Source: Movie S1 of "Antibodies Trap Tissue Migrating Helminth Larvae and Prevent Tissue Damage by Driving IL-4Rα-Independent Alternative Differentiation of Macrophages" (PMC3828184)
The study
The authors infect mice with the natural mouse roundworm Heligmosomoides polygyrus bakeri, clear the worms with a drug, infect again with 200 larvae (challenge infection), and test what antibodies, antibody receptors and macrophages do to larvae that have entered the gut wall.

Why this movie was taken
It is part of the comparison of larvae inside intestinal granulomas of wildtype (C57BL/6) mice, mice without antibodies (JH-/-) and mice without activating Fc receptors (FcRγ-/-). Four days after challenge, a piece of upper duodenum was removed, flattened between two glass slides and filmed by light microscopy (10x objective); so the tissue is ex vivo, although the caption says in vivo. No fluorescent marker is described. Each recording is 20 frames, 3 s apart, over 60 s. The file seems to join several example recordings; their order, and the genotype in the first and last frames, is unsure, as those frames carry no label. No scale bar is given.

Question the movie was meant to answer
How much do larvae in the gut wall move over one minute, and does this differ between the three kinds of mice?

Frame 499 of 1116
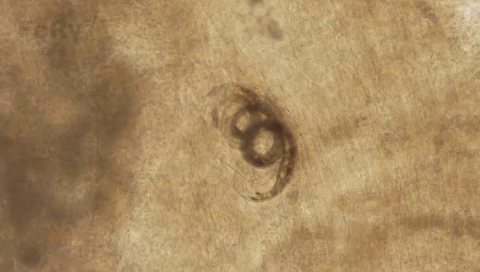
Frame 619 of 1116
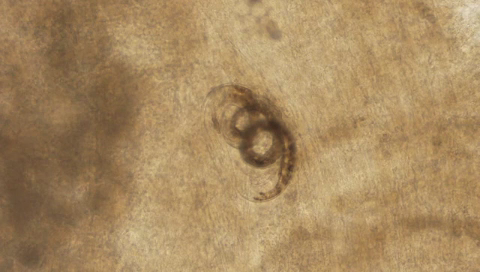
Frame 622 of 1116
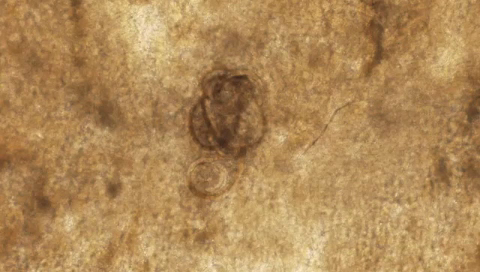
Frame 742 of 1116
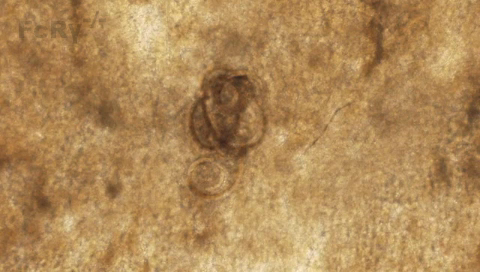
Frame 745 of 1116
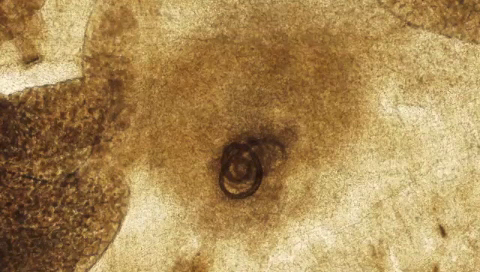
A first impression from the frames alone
Granular material streams one way around a nearly still larva. Note 11, made from denser viewing, records texture sliding in the same direction along both flanks of the worm at unequal speeds and joining beyond the pale ring. The loops and outside tissue stay in place. The sparse contact-sheet frames confirm the stable worm and tissue but cannot show the flow. A worm cavity that drains through a channel, perhaps its entry burrow or a lymphatic, would be a route for worm secretions and host cells that the background does not describe. Inference: the drive could be slide pressure, residual vessel or lymph flow, or fluid released by the worm. Nothing identifies the particles.

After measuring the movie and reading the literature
Fluid streams past a worm in gut wall
In one recording of mouse gut pressed between glass slides, grainy material flows one way, parts around a nearly still worm larva and rejoins beyond it; because two other recordings show streams that do not wrap the worm, the flow is most likely fluid draining through a vessel or cleft of freshly cut tissue.

What cannot be tested comes first: no marker, dye, scale or uncompressed recording exists, so the conduit, the fluid and the drive are inferred.

The stream itself is real, in 1 of 15 gut-wall recordings. In the third FcRγ-/- recording a coiled larva of Heligmosomoides hardly moves, and tissue stays registered to about 0.15 pixel with steady sharpness. Texture enters from the top of the field, parts around the larva and leaves at the bottom. Both flanks move the same way at unequal speeds: about 3.5 pixels per 3 s at lower right against 0.5-0.75 at left, with no net movement in ring or tissue. Interval signs are 18 of 18 positive at lower right, 16 of 18 at left, 10 of 18 at the inlet with none negative, and 16 of 18 at the outlet with one negative. The first reader was right on direction, unequal speed and rejoining, and missed the inlet. The inlet makes the worm an unlikely source, and the shared direction excludes a worm sliding along itself.

Streaming as such is not special to this larva or to receptor-deficient mice. In Movie S5, 2 of 6 recordings, one untreated and one BEC-treated, show streams in narrow, partly branching channels beside the larva. None of the other 14 recordings shows a split around a worm, although the detector misses slow flow. In the BEC recording one strand seemed to come from the larva, but movement is lost before the worm's edge. That counts against a general draining pocket.

Passive drainage in cut, flattened tissue is my preferred drive, about 70%. The inlet slows sevenfold and the lower right arm slows, yet left arm and outlet barely change, and a brief peak shared by left arm and outlet leaves contraction possible. Where the conduit lies is open. The outline fits the worm and the ring interior is as still as tissue, but change over the loops is well above tissue, as flow passing over or under the worm would give. A forking vessel is therefore at least as good as an open pocket, which I put at 20%. Fig S1A shows a larva in a reddish band running past it, a hint only. Colour cannot identify blood here.

The paper draws the worm by hand in first and last frames and does not discuss the stream in the passages and figures examined. The nearest opened work concerns filarial larvae in skin lymphatics. Next: uncompressed tissue, vascular and pocket dyes, CD31 and LYVE-1.

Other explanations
The first three concern where the conduit lies and overlap with the passive drive above.
1. Vessel that forks or passes at the worm, not connected to its pocket, about 40%. For: inlet and outlet nearly collinear; vessel-like branching streams in 2 S5 recordings; change over the loops is 15 times tissue, as flow passing over or under would give. Against: outline follows the worm and ring interior is at tissue level.
2. Pocket open to through-flow by a cleft or burrow, about 20%. For: spindle fitted to the larva with conduits at both ends. Against: 0 of 14 other recordings; BEC 1 strand does not reach its worm.
3. Larva inside a blood or lymph vessel, about 15%. For: Fig S1A larva lies in a reddish band extending past it. Against: no wall or marker seen.
(Remainder: undecided.)
4. Worm sliding along itself or gut contents, under 3%: both flanks go the same way and streams reach the image edges.
5. Worm as the fluid source, under 5%: flow already enters from upstream (inlet 10 of 18 intervals positive, 0 negative).
6. Compression of video, focus or drift, under 2%: zero lag in controls, consistent sign.
7. Vessel or lymph contraction as drive, about 15%. For: shared mid-record peak in left arm and outlet. Against: one event; inlet and right arm do not share it.

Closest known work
Nearest opened: PMC6603047, Litomosoides larvae enter skin collecting lymphatics and follow flow in a microfluidic maze. Same: nematode larva and flow in a conduit. Differs: skin, travelling larvae, stained vessels. Left as new: a stream parting around a coiled, stationary larva in gut wall, one recording. 
PMC7039810 (opened): gut bleeding and vascular injury with this worm when NK cells are depleted; no flow imaging. PMC5573728 (opened): this worm drives lymphatic growth in the mesenteric node; it speculates on increased lymph flow, but no gut-wall flow is shown in passages read. PMC10109486 (opened): larval trapping; no flow in passages read. PMC3744408 (opened): larvae encyst in submucosa next to serosa. PMC6053214 (opened): intestinal vasculature review; no match for the worm's name or lymphatic. PMC2784295 (not opened, abstract): lymphatics in Onchocerca nodules, static.

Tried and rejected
Drift, focus and brightness. Shuffled-order null: too broad to use, spans the full search range. Colour as a blood test: positive control failed. Red JH-/- vessel: flicker without directed lag, so not counted as flow. S5 BEC 3 strips: no moving windows, not counted. FcRγ-/- first recording: moving worm and halo, no stream. S5 BEC 2: movement is a large moving larva, not counted. BEC 1 as a pocket draining towards the edge: tested and not supported near the worm. Uniform detector: 0 in three C57BL/6 recordings of S1, but it also missed BEC 1, so a negative covers only faster flow. Steady decay: supported for inlet and lower right, not for left and outlet.

